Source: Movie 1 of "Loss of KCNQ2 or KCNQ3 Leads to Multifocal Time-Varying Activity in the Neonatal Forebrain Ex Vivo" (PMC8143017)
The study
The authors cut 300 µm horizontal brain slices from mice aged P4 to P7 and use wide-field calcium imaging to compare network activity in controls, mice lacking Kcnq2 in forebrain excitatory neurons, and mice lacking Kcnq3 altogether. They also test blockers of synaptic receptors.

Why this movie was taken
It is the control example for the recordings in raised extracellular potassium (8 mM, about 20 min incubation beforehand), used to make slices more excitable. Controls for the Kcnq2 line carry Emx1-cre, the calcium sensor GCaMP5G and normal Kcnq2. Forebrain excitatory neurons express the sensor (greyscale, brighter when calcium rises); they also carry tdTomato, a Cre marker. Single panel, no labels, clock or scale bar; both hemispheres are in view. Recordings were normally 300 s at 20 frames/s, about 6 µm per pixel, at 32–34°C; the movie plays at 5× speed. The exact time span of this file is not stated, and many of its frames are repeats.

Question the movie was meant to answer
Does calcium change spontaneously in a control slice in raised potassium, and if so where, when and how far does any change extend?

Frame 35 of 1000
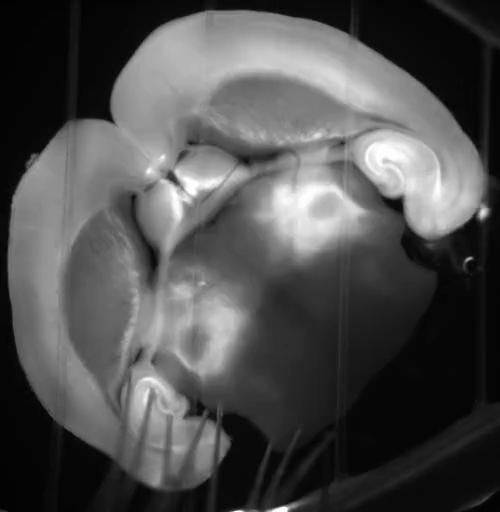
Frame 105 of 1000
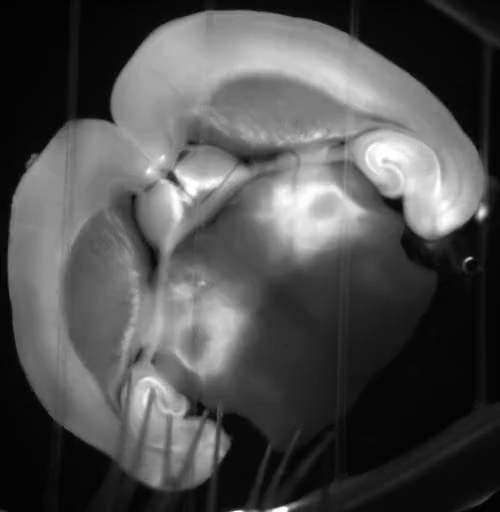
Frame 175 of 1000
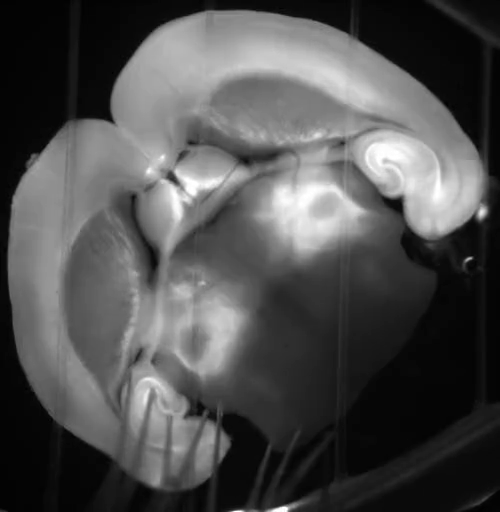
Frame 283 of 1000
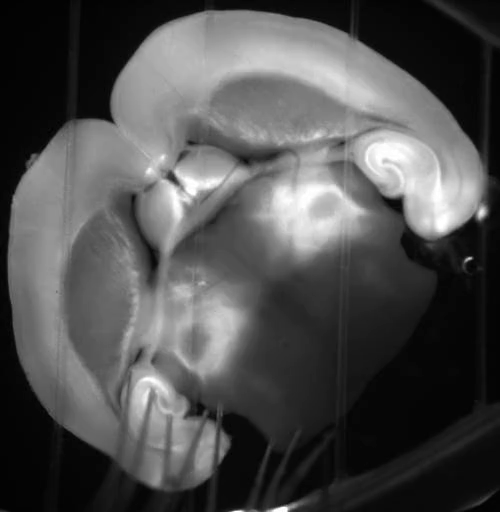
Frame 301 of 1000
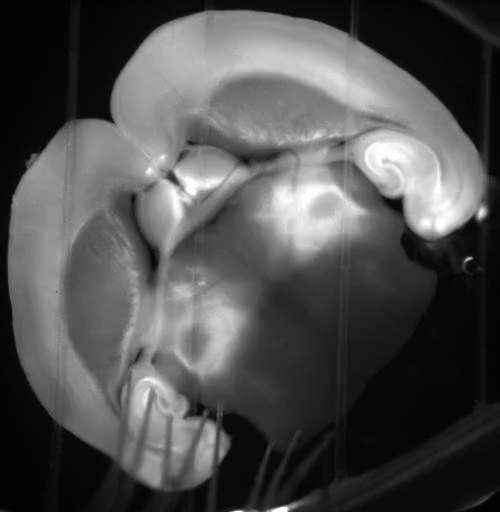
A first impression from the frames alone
CA3 bursts may have two entry patterns: hilus last when CA3 fires alone, hilus early when cortex fires first. Most CA3 bursts begin toward the CA2 side and reach the hilar tip last, including those during cortical silence. Two bursts that start several frames after a cortical bout differ: at 339 to 343 the hilar tip rises with the arc, and from 993 it brightens early and strongly. Entorhinal axons excite dentate granule cells, so cortically triggered bursts could enter through dentate and hilus while spontaneous ones start within CA3. Burst direction would then report who triggered it. Only two cases support this. The strong burst near 779, which starts with the lateral wave, still reaches the tip last, and so do early bursts during cortical activity.

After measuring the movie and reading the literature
Newborn hippocampal bursts sometimes start near dentate
In one newborn mouse brain slice, 12 of 16 calcium bursts in hippocampal area CA3 reached the tip beside the dentate gyrus last, while 2 of 16 reached it first and 2 tied; whether the dentate gyrus caused the reversals was not tested, and both orders are already known from adult seizure-model slices.

The cause of the reversed bursts is untested here: nothing was stimulated or cut, and the correlations across all bursts were not significant.

What is seen is the order. CA3 in the free hemisphere fires 16 times. Over 75 choices of region and threshold, 12 of 16 bursts always reach the hilar tip last, including all 7 fired while the cortex was silent. In the opposite hemisphere 17 of 17 are tip-last.

Four of 16 differ. Two are tip-first. Near 285 the tip lights alone and CA3a/b follow roughly 4 to 10 frames later; the first reader missed this one. At 341 the tip leads by about 3 frames, close to the sampling limit. Two are ties: 250, and 997, which the movie cuts off and where a frozen compression block hides the rise until frame 993.

The reader's rule, that a preceding cortical bout sets the order, fails as stated. Active and quiet bursts do not differ (p = 0.24), and burst 72, just after a large cortical rise, has the latest tip of all. A narrower possibility is that the cortex must first recruit the dentate gyrus. A curved band on the granule layer brightens ahead of the tip before 293, 341 and 997. At 293 and 997 it is brighter than tissue nearer the cortex, so scattered light is a poor explanation; at 341 it is hardly above its flank. At 779 the dentate lights only after the tip, and that burst is tip-last.

Several measurements speak against it. Burst 72 also has a small dentate rise. Burst 250 ties with none. The late dentate rise after 779 is followed by a tip-last burst. Dentate rise does not correlate with delay over all bursts (p = 0.20), and the one favourable comparison (p = 0.005) used bursts picked after looking. Only burst 293 has both a clear dentate signal and a clear lead. Loosely coupled CA3a and hilar generators remain a strong rival. The other three movies contain no comparable bursts.

The source paper notes spread from entorhinal cortex to hippocampus in mutants, but the figures I opened treat CA3 as one region. Both orders are published: in adult low-magnesium slices interictal events run from CA3a to CA3c, and entorhinal ictal events from dentate to CA3c to CA3a (PMC3960561). In newborn rats entorhinal firing precedes early sharp waves (PMC11082381). The movie adds a possible neonatal example in one slice. Perforant-path stimulation or a cut, with uncompressed data, would settle it.

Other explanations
1. Weakly coupled CA3a and hilar generators with variable order (30%). For: delays from -4 to +13 in similar cortical states; steady tip amplitude while the arc varies; bursts 72 and 250. Against: the three largest dentate rises fall on bursts among the four lowest delays (post hoc).
2. Input from the opposite hemisphere (10%). For: right tip 284 coincides with left tip 285; 6 of 16 right bursts lie within 5 frames of a left one vs 2.7 by shuffle, p = 0.018, one window chosen after looking. Against: 250 and 997 have no left partner within 30 frames; most partnered bursts are tip-last.
3. Codec delay or scatter (13%). Updates are stepped in blocks. It can make the ties at 250 and 997, a 2-3 frame lead at 341, and most of the weak band at 331-335. It does not easily explain the spatially separate tip at 285 or the curved band at 276-280 and 987-991.
4. Refractory CA3a after a short interval (2%). Against: 72 follows a 46-frame interval and is strongly tip-late.

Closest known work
Nearest, PMC3960561 (opened by passages): adult mouse entorhinal-hippocampal slices, low Mg, electrode array. Interictal discharges start in CA3a and run to CA3c and CA1; ictal discharges from entorhinal cortex appear first in dentate, then CA3c, CA3b, CA3a. Same two orders, same inferred route. Left as new here: neonatal control tissue, 8 mM potassium, calcium imaging, and the order changing between brief bursts in one recording.
PMC3439738 (opened by passages): perforant-path stimulation drives dentate to CA3 to CA1 waves in mouse slices; evoked, not spontaneous.
PMC11082381 (opened by passages): neonatal rat in vivo, medial entorhinal activity precedes hippocampal early sharp waves; the passages I read give no order along CA3.
PMC7069380 (not opened; abstract opening only): direct entorhinal input to CA3 in slices with GCaMP6s.

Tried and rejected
Cortical activity vs silence as predictor of order: p = 0.24. Cortical rise 5-30 frames before the first hippocampal onset: p = 0.07. Dentate rise vs delay: permutation p = 0.20; entorhinal rise vs delay: p = 0.49. Same reversal in the other hemisphere: 0 of 17. Movies 2-4: no comparable bursts. Short interval as cause: contradicted by burst 72. Timing in seconds: not attempted, because the time span of the file is unknown.

